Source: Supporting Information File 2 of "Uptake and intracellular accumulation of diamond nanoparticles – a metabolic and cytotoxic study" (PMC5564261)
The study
The authors expose human osteoblast-like SAOS-2 cells to nanodiamonds that differ in production method, size, concentration and surface chemistry. They measure metabolic activity and cell number after 3 and 7 days, and film live cells with the particles.

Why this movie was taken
It shows cells with NA-5, detonation nanodiamonds (nominal diameter 5 nm) annealed in air at 450 °C for 30 min to give an oxygen-terminated surface, at 10 µg/mL (3 µg/cm2). A companion movie shows the same particles as received, not annealed (NR-5). Cells were seeded on a glass-bottom dish and grown for 24 h before imaging. Single panel, phase contrast, 40× objective, 37 °C, 5% CO2; no fluorescent marker is described for this movie. Images were taken every 2 min for the first 6 h, then every 10 min up to 72 h, so playback speed may not be uniform. The printed clock runs from 00:00 to 72:00 (hours). Scale bar 50 µm.

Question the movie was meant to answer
How do the cells and the annealed nanodiamonds interact over three days, are particles taken up, and what happens to the cells?

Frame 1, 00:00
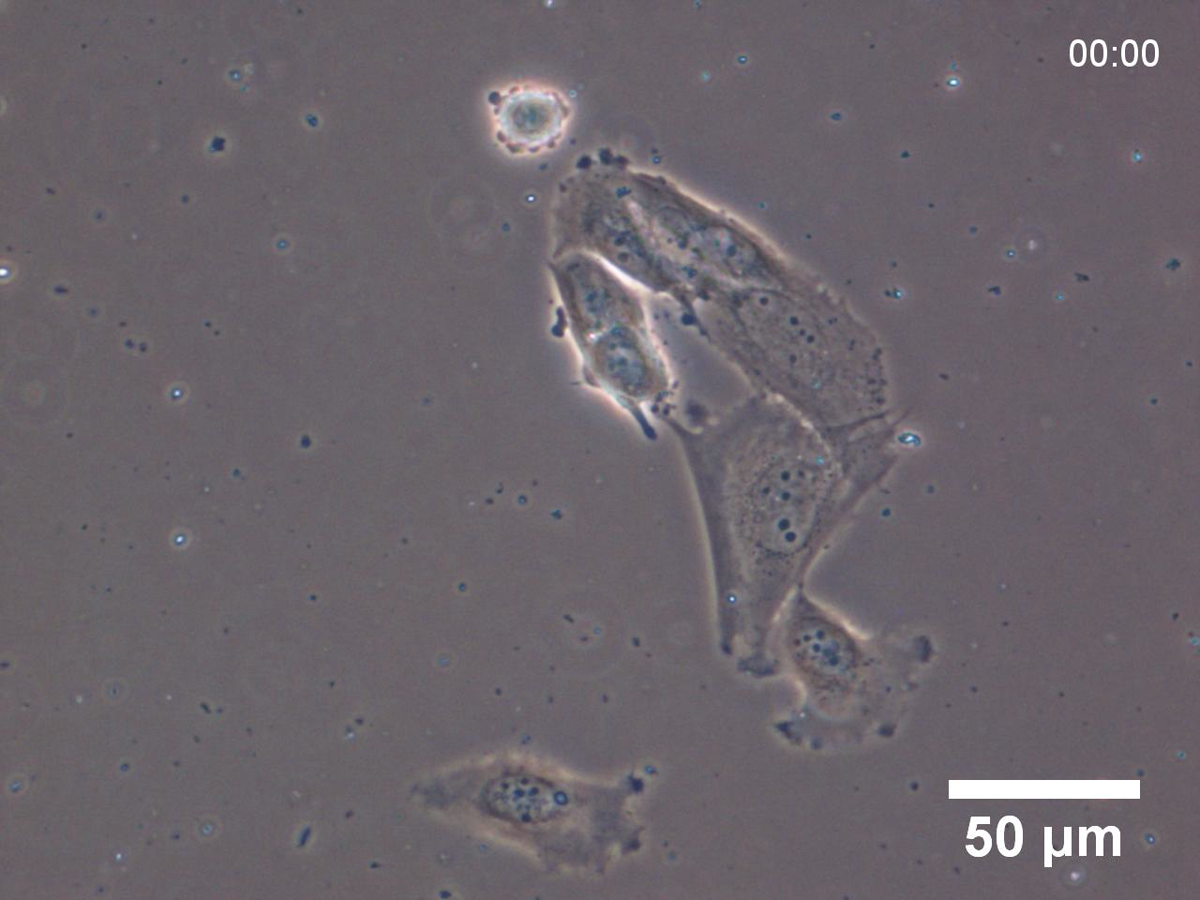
These are SAOS-2 cells, an osteosarcoma-derived line that keeps osteoblast features, growing on glass and about to be followed for three days with oxygen-terminated nanodiamonds. Such cells normally adhere through integrins, push out actin-driven lamellipodia, crawl and divide, while taking in material by endocytosis. A 5 nm diamond cannot be resolved here, so the specks strewn over the open glass, some floating out of focus, are probably micrometre-scale agglomerates that reach cells by settling or by being crawled into. The film asks whether the cells gather and engulf them, and whether that load impairs movement, division or survival.

At the start most cells are well spread and look healthy, with thin cytoplasm and intact nuclei holding several dense, round nucleoli, which suggests active ribosome production. Most form a loose cluster touching along their borders, and the lowest cell of that cluster spreads a broad lamella. Dense lumps sit at several cell margins; they could be captured agglomerates or thick actin ruffles, and only their later movement can separate these. A rounded, halo-rimmed cell with knobs around its edge may be in mitosis, loosely attached or dying. Some grains overlie cells, but one frame cannot show whether they are inside.

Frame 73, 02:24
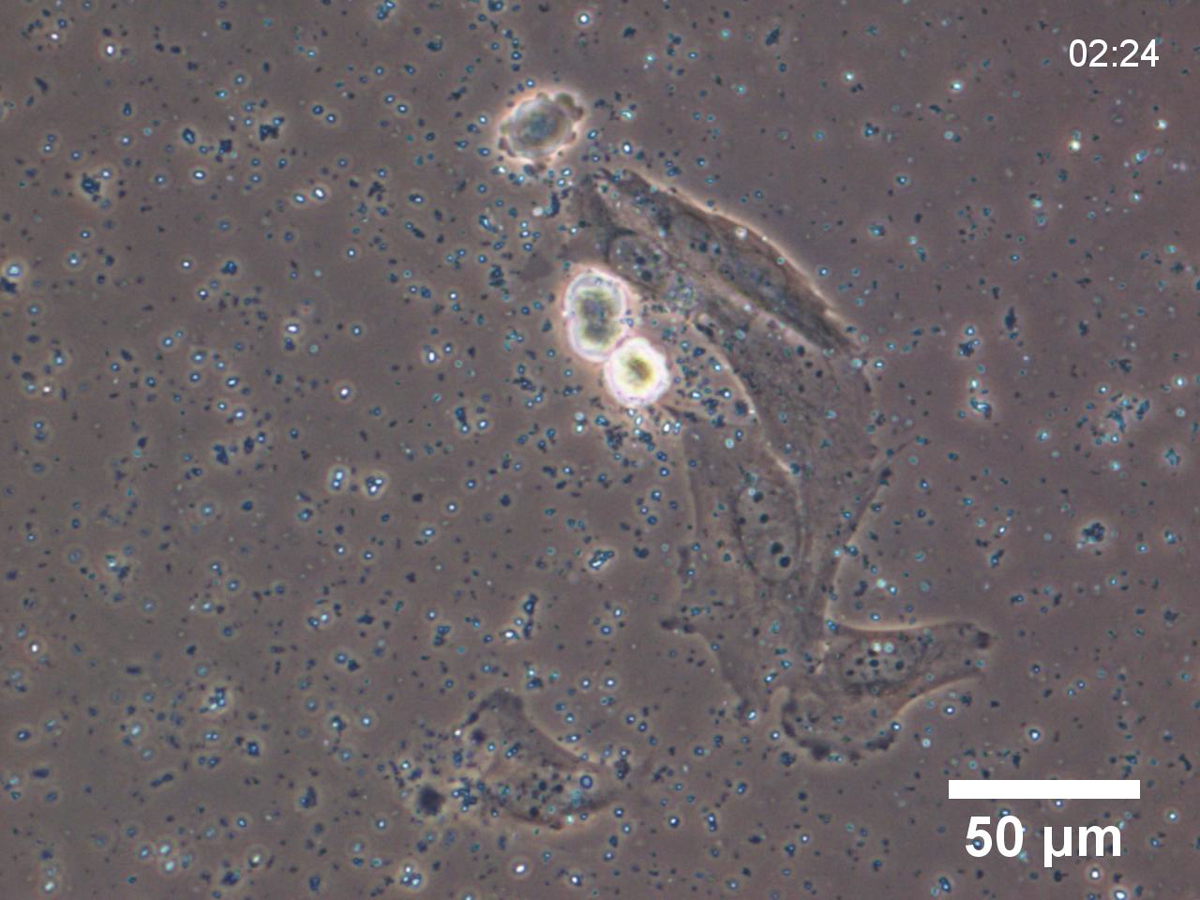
Nanodiamond agglomerates settle steadily onto the culture: grains on open glass multiply roughly tenfold by about 02:00, then level off, so most of the early dose has now reached the cell surface. They also collect over the lone cell and beside the rounded pair. Ruffling lamellae may be gathering them, but uptake is not yet demonstrated.

The two compact cells in the cluster rounded up between about 01:12 and 02:00, the lower one first. The upper has since become waisted with two dense masses, suggesting anaphase or early cytokinesis. Mitotic rounding, through adhesion loss and cortical actomyosin tension, fits this best. The lower, very refractile cell could be mitotic or dying.

The marginal lumps noted earlier appear and vanish within 24 minutes, so many are probably actin ruffles. The persistently round cell has not divided and its knobs keep changing, which favours blebbing in a poorly attached or stressed cell over ordinary mitosis. Its neighbours remain spread and motile, closing the gap inside the cluster.

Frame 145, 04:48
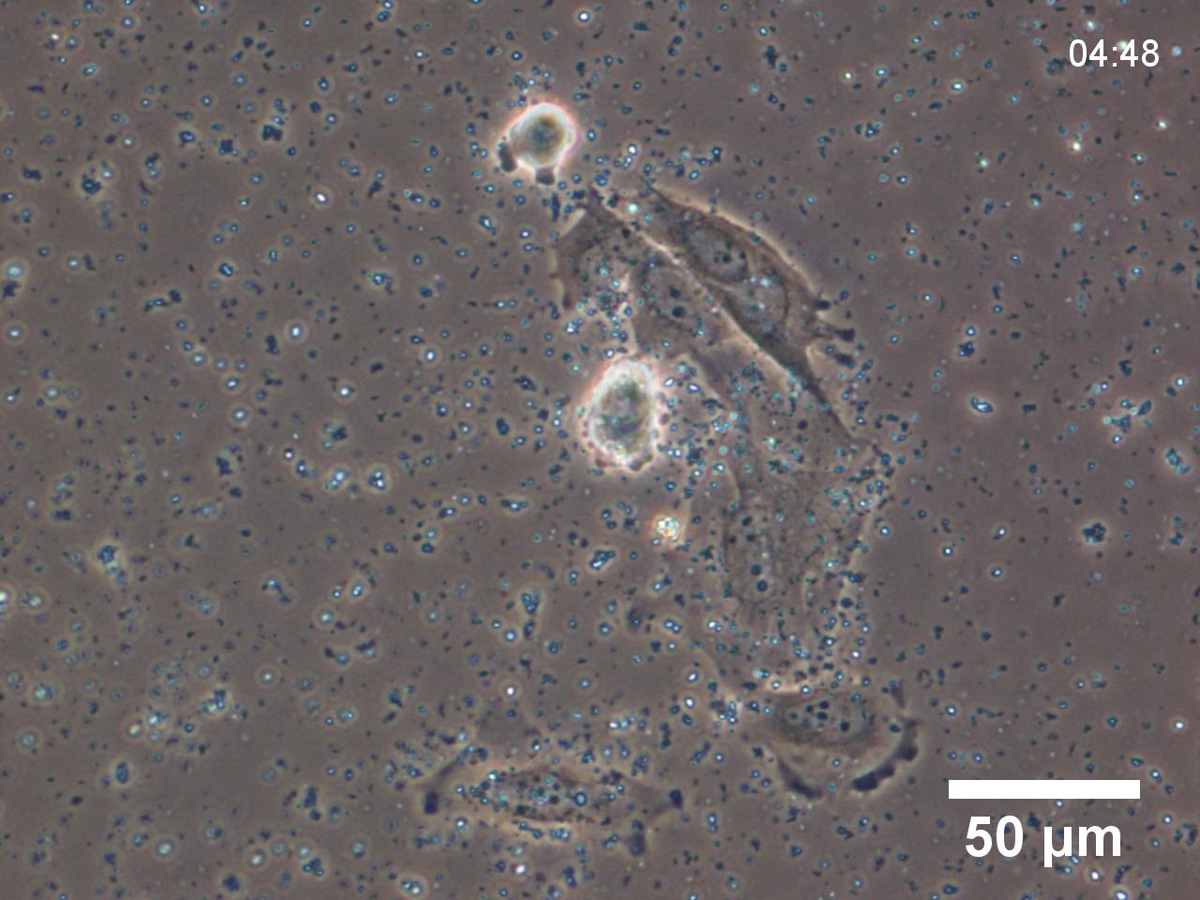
The waisted cell completes division: by 02:48 it has split into two separate daughters, confirming the mitotic reading. The upper daughter soon loses its bright rim and flattens against the cluster, as expected when integrin adhesions and lamellipodia rebuild after cytokinesis. The lower daughter presses against the refractile neighbour, and by 04:00 the two look like one elongated, later knobby body. Overlap or close packing is likeliest, with fusion unproven. No furrow is visible in the neighbour, so its mitosis remains unconfirmed. The isolated round cell still has not spread.

Grains on open glass no longer increase obviously, so cell movement may now matter more than settling. The lone cell elongates and carries more agglomerates around its nucleus, consistent with gathering and early endocytosis, though they may still lie on its surface. Grains also line the central cells, which are now very thin. The lowest cell raises thick crescent ruffles at its outer edge, so actin-driven protrusion continues despite the particles.

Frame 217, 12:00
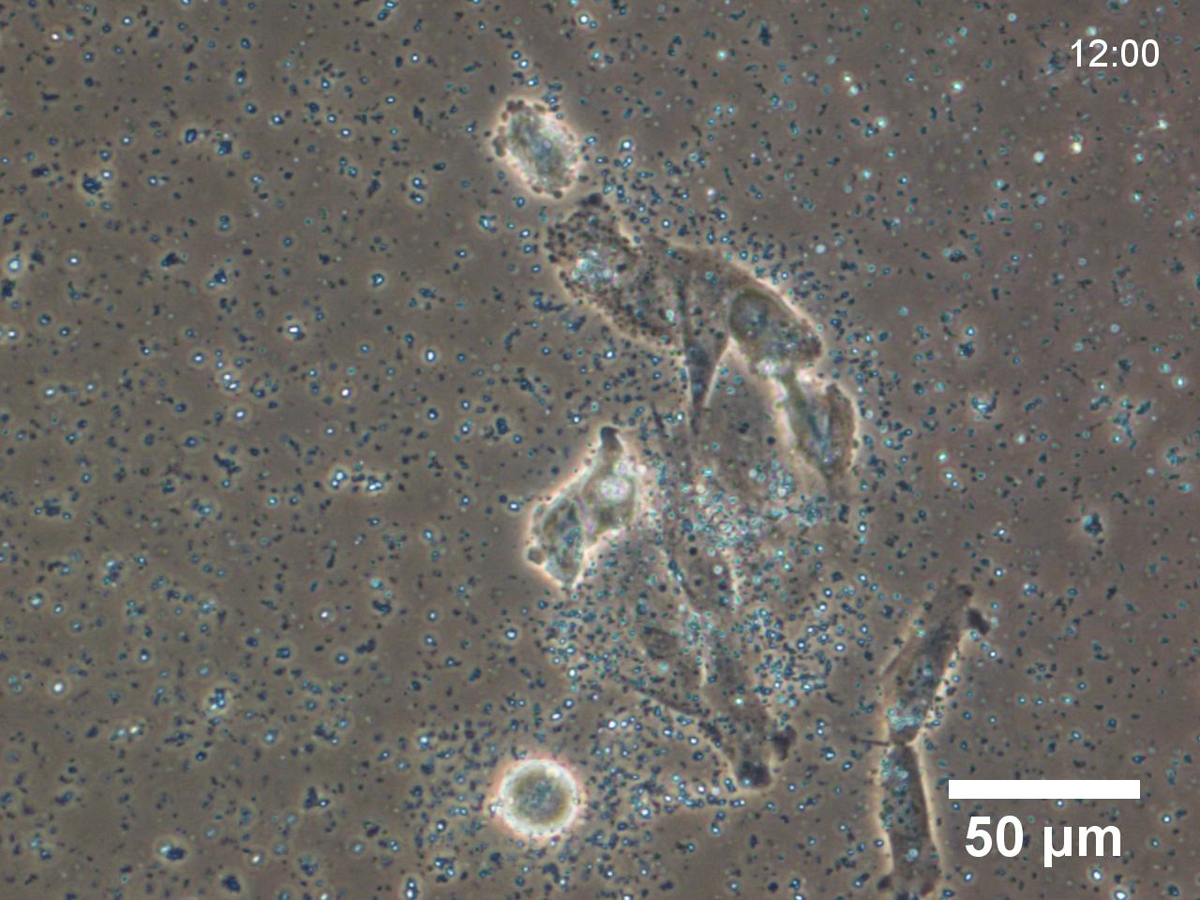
The culture divides repeatedly despite its growing particle load, with about half as many grains again on open glass as at 04:48. One thin central cell retracts from about 05:14, becomes a refractile ball by 06:00 and pinches into two lobes by 06:20; both daughters spread by 08:00. The persistently round cell loses its knobs, swells into a smooth sphere by 08:40 and becomes two spheres by 09:20. It was therefore viable and cycling, but its daughters pack into a single knobby oval and still have not spread. An upper-cluster cell, round by 08:00, becomes two lobes by 10:30, and the lowest cell rounds by 10:00 and is two angular cells by 11:20. Only the lone cell's fate is open: it contracts by 10:00 and is now a smooth sphere, perhaps entering mitosis; detachment or death remains possible.

Agglomerates now crowd over and around the cluster more densely than on distant glass, so the cells are probably concentrating them by dragging and retracting membrane. A compact clump sits on one newborn upper cell. Internalisation is likely but unproven. The other knobby, elongated body now shows two lobes and a protrusion, favouring two packed cells over fusion.

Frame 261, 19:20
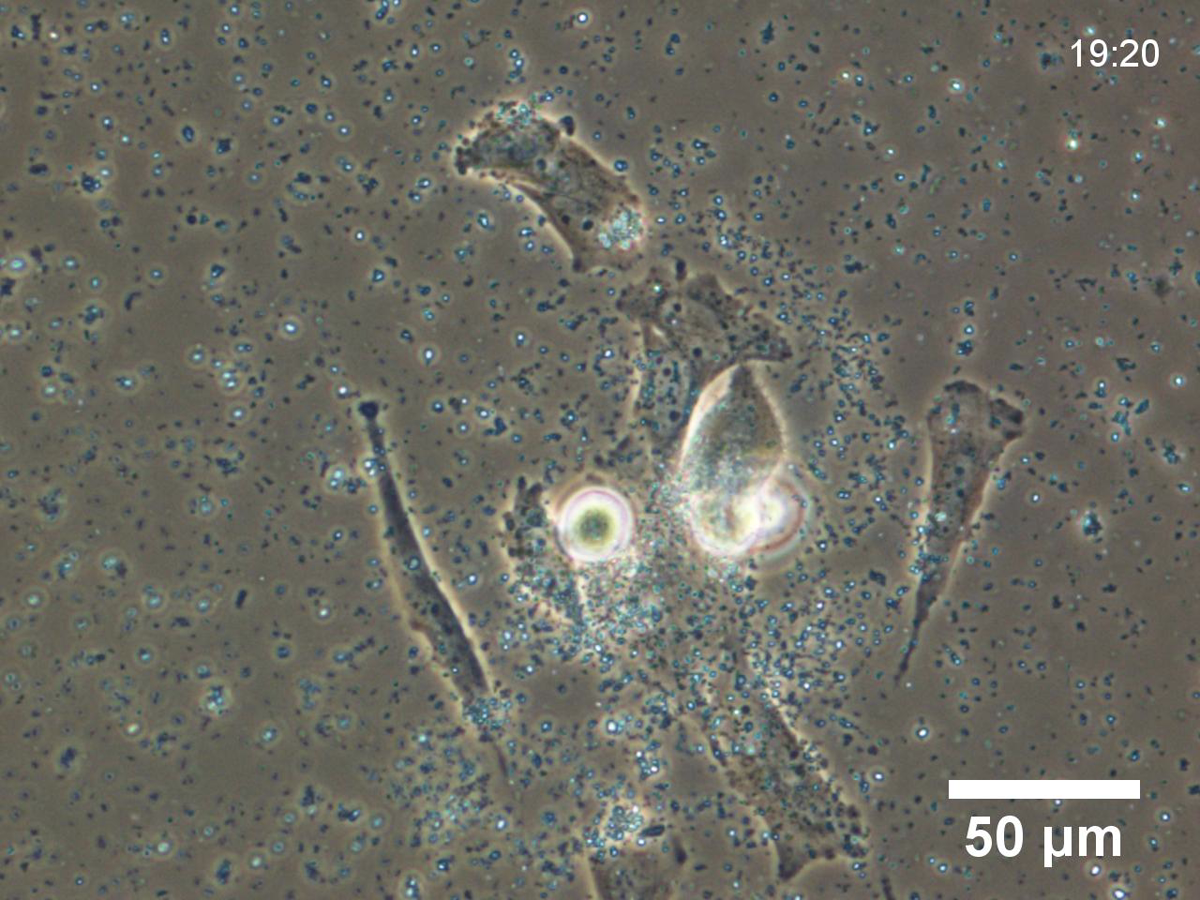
The culture is still dividing and crawling under its particle load. The lone sphere pinches into two spheres by 13:30 and both daughters are spread by 14:30, so it was in mitosis rather than dying, with grains over both. One daughter moves away as a narrow spindle, while the end-to-end pair separates and its upper cell becomes a wedge with a broad, probably leading, lamella and a thin tail. The oval formed by the long-round cell's daughters finally spreads by about 16:00 against or over a particle-bearing neighbour, so those daughters needed more than six hours to readhere.

The other two-lobed body resolves into two cells by 15:40, weakening the case for fusion; one rounds into a refractile sphere by 19:00. A cell in the right arm rounds by 18:00, then slides about 20 µm and, after 18:50, almost 30 µm back over the cluster, so it is barely anchored. A central cell beneath contracts from 19:10, and bright lobes overlap it at 19:20. These look like further mitoses, but no furrow is clear.

Compact agglomerate clusters ride with the spindle and the upper cells, showing firm attachment or uptake. A dense patch left near the first division suggests cells also shed or abandon some.

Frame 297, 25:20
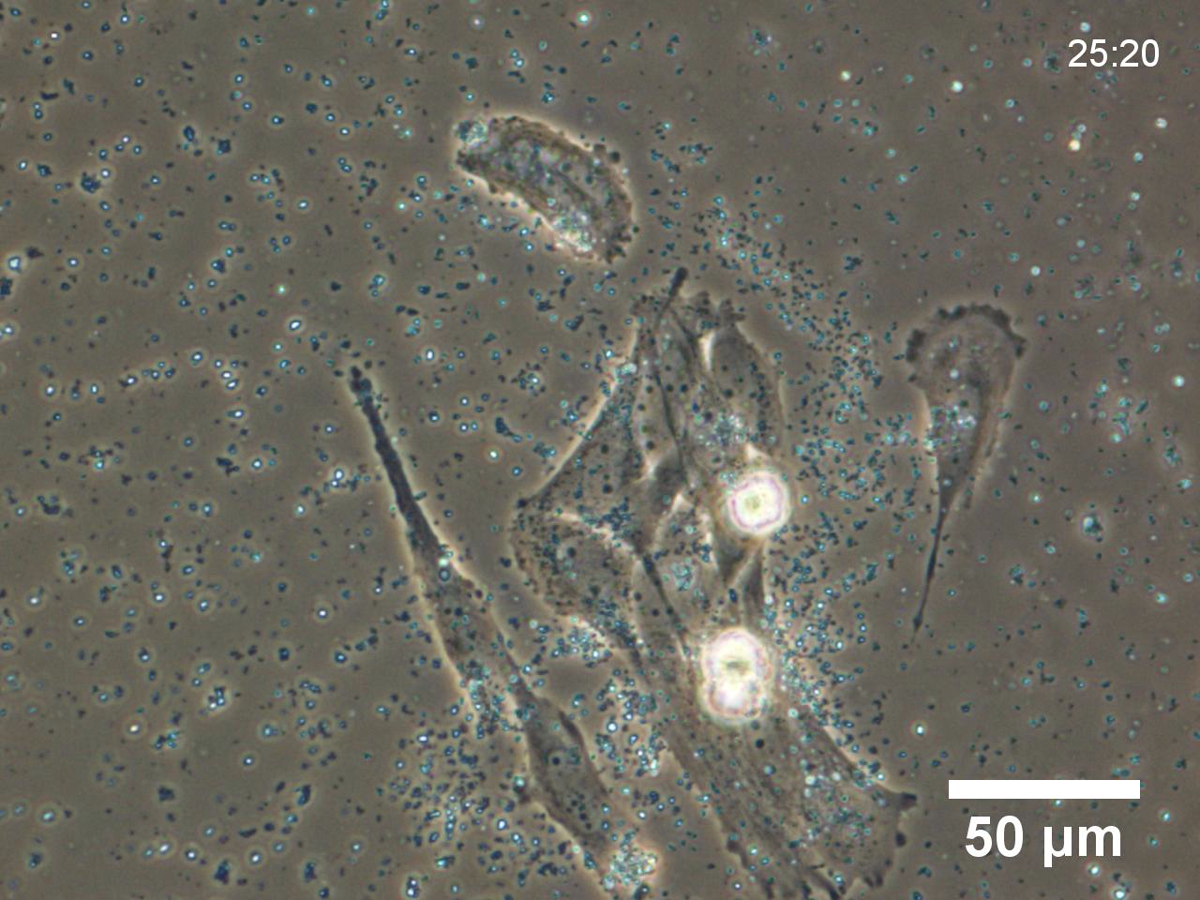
Several mitoses run through the cluster, but their daughters readhere badly. The left sphere is smooth until about 21:10 and pinches into two lobes by 21:30. The lobes stay refractile and turn until they look like a single sphere at 22:30; the pair then rolls about 30 µm into the centre between 23:10 and 23:20, uncovering a flat cell with a clear nucleus. The waisted body there at 25:20 is this same pair, so it marks sisters that have not spread almost four hours after cleavage rather than a new division.

The contracting central cell flattens again by about 21:20 with its agglomerates. Beside it, two spheres at 19:50 become four smaller dark-cored bodies by 20:30, then two adjoining bodies by 22:20; overlapping divisions fit best, although a multipolar division or blebbing is possible. One of these bodies becomes refractile again by 23:30 as a smaller sphere above the pair, probably an unspread daughter.

Flattened cells refill the centre. A cell crawls in from below behind a ruffled edge and aligns with the spindle, while the wedge advances roughly 20 µm, confirming its broad end leads. The agglomerates grouped behind its lamella fit endocytic delivery toward the nucleus, without proving uptake; motility clearly persists under this load.

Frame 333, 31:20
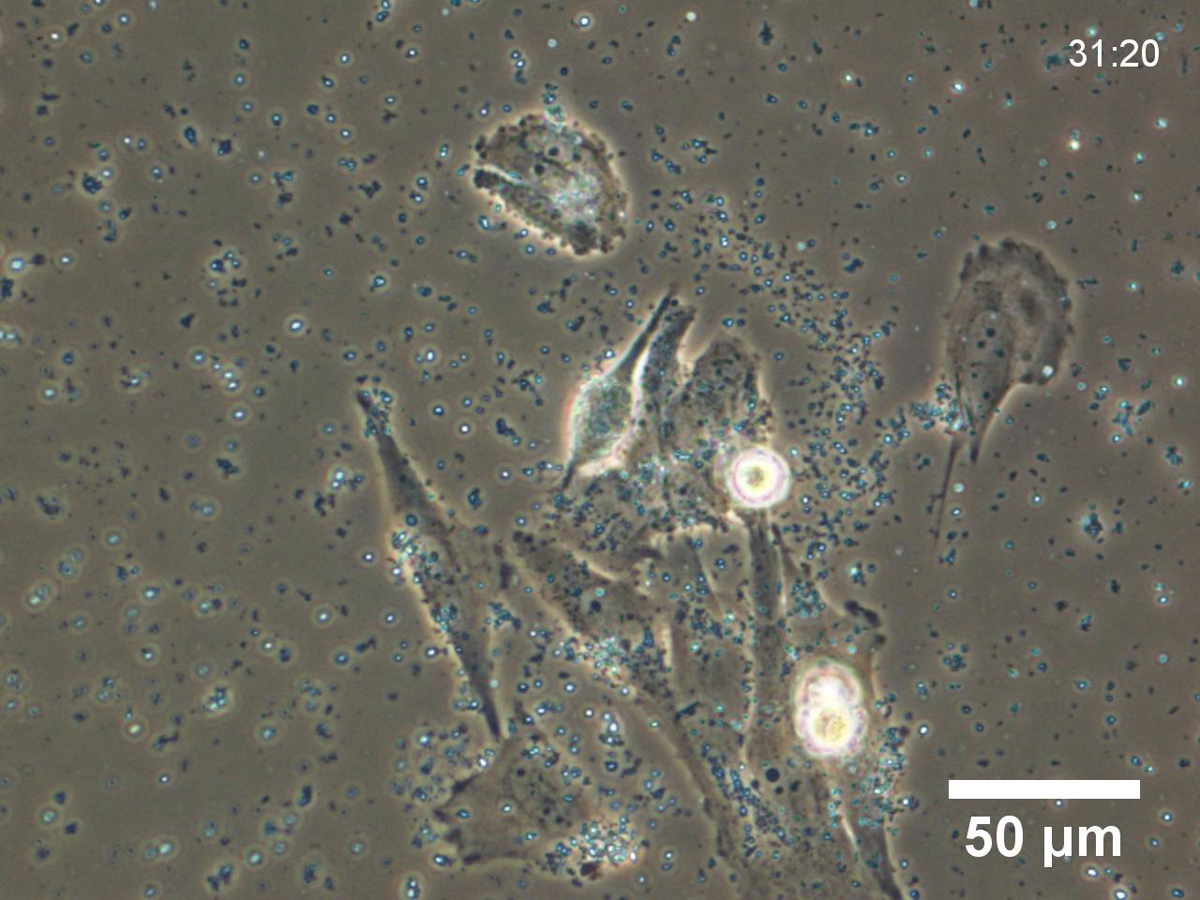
Migration and contraction continue, but some daughter cells do not recover from mitosis. The pair that cleaved near 21:30 stays refractile, tumbling and drifting about 25 µm across the cells below. Earlier daughters often flattened within a few hours, so weak adhesion or declining viability is likely. The smaller sphere also stays round with no furrow; having arisen among the earlier multi-lobed bodies, it is more likely an unspread daughter than a cell held in mitosis. Neither shows whether nanodiamonds are responsible.

A spread cell at the cluster's upper left suddenly contracts into a refractile spindle after 31:10, possibly preparing to divide.

The wedge advances another 20 µm and widens its lamella, but the agglomerates behind it stay put and now lie beside its tail. My earlier reading of endocytic delivery there is weakened; they were probably surface-bound, underneath or shed. The top cells, by contrast, keep a compact cluster as they change shape, the better candidate for uptake. The spindle and its companion separate, and the companion spreads beside the particle patch. Fine grains on distant, cell-free glass have thinned to about half their 12:00 number, so some probably detach or merge without any cell touching them.

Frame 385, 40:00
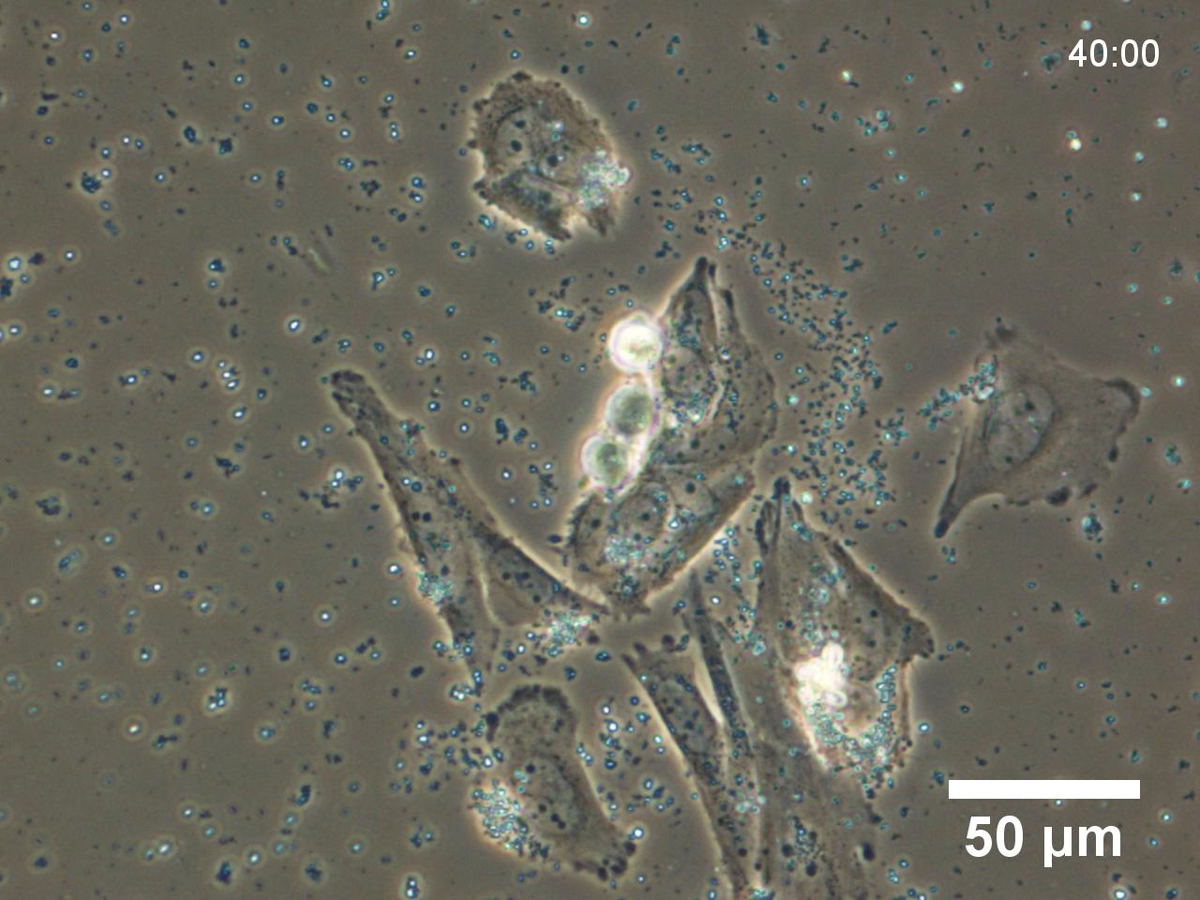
Death and proliferation now run side by side. The upper-left spindle is a sphere by 31:40, elongates at 32:00, and by 32:30 one daughter has flattened while its sister stays a refractile ball that is still round at 40:00. That long-lasting sphere is therefore a newborn cell failing to readhere rather than one arrested in mitosis.

A particle-laden cell beside the tumbling pair contracts by 33:40 and becomes two bodies between 34:30 and 35:00, probably dividing. The pair itself loses its bright halo by 36:00 among crowded, particle-filled bodies, as if at last settling. At 36:50 one body there erupts into finger-like blebs, and from 37:10 a compact bright knot remains over a spread cell. This fits apoptosis; whether the dying cell belonged to the pair is unclear, and engulfment is unproven.

Other cells divide cleanly. A lower cell turns refractile at 36:20, is two lobes by 36:50 and two angular cells by 37:20, and a flat cell beside the lasting sphere rounds by 39:20 and is two lobes at 40:00. The smaller sphere flattens at 37:30, leaving agglomerates beside a clear nucleus, so it respread. The lower companion carries a dense agglomerate clump some 15–20 µm, strengthening the case for firm attachment or uptake. The wedge loses its broad lamella and becomes polygonal, suggesting weakened polarity.

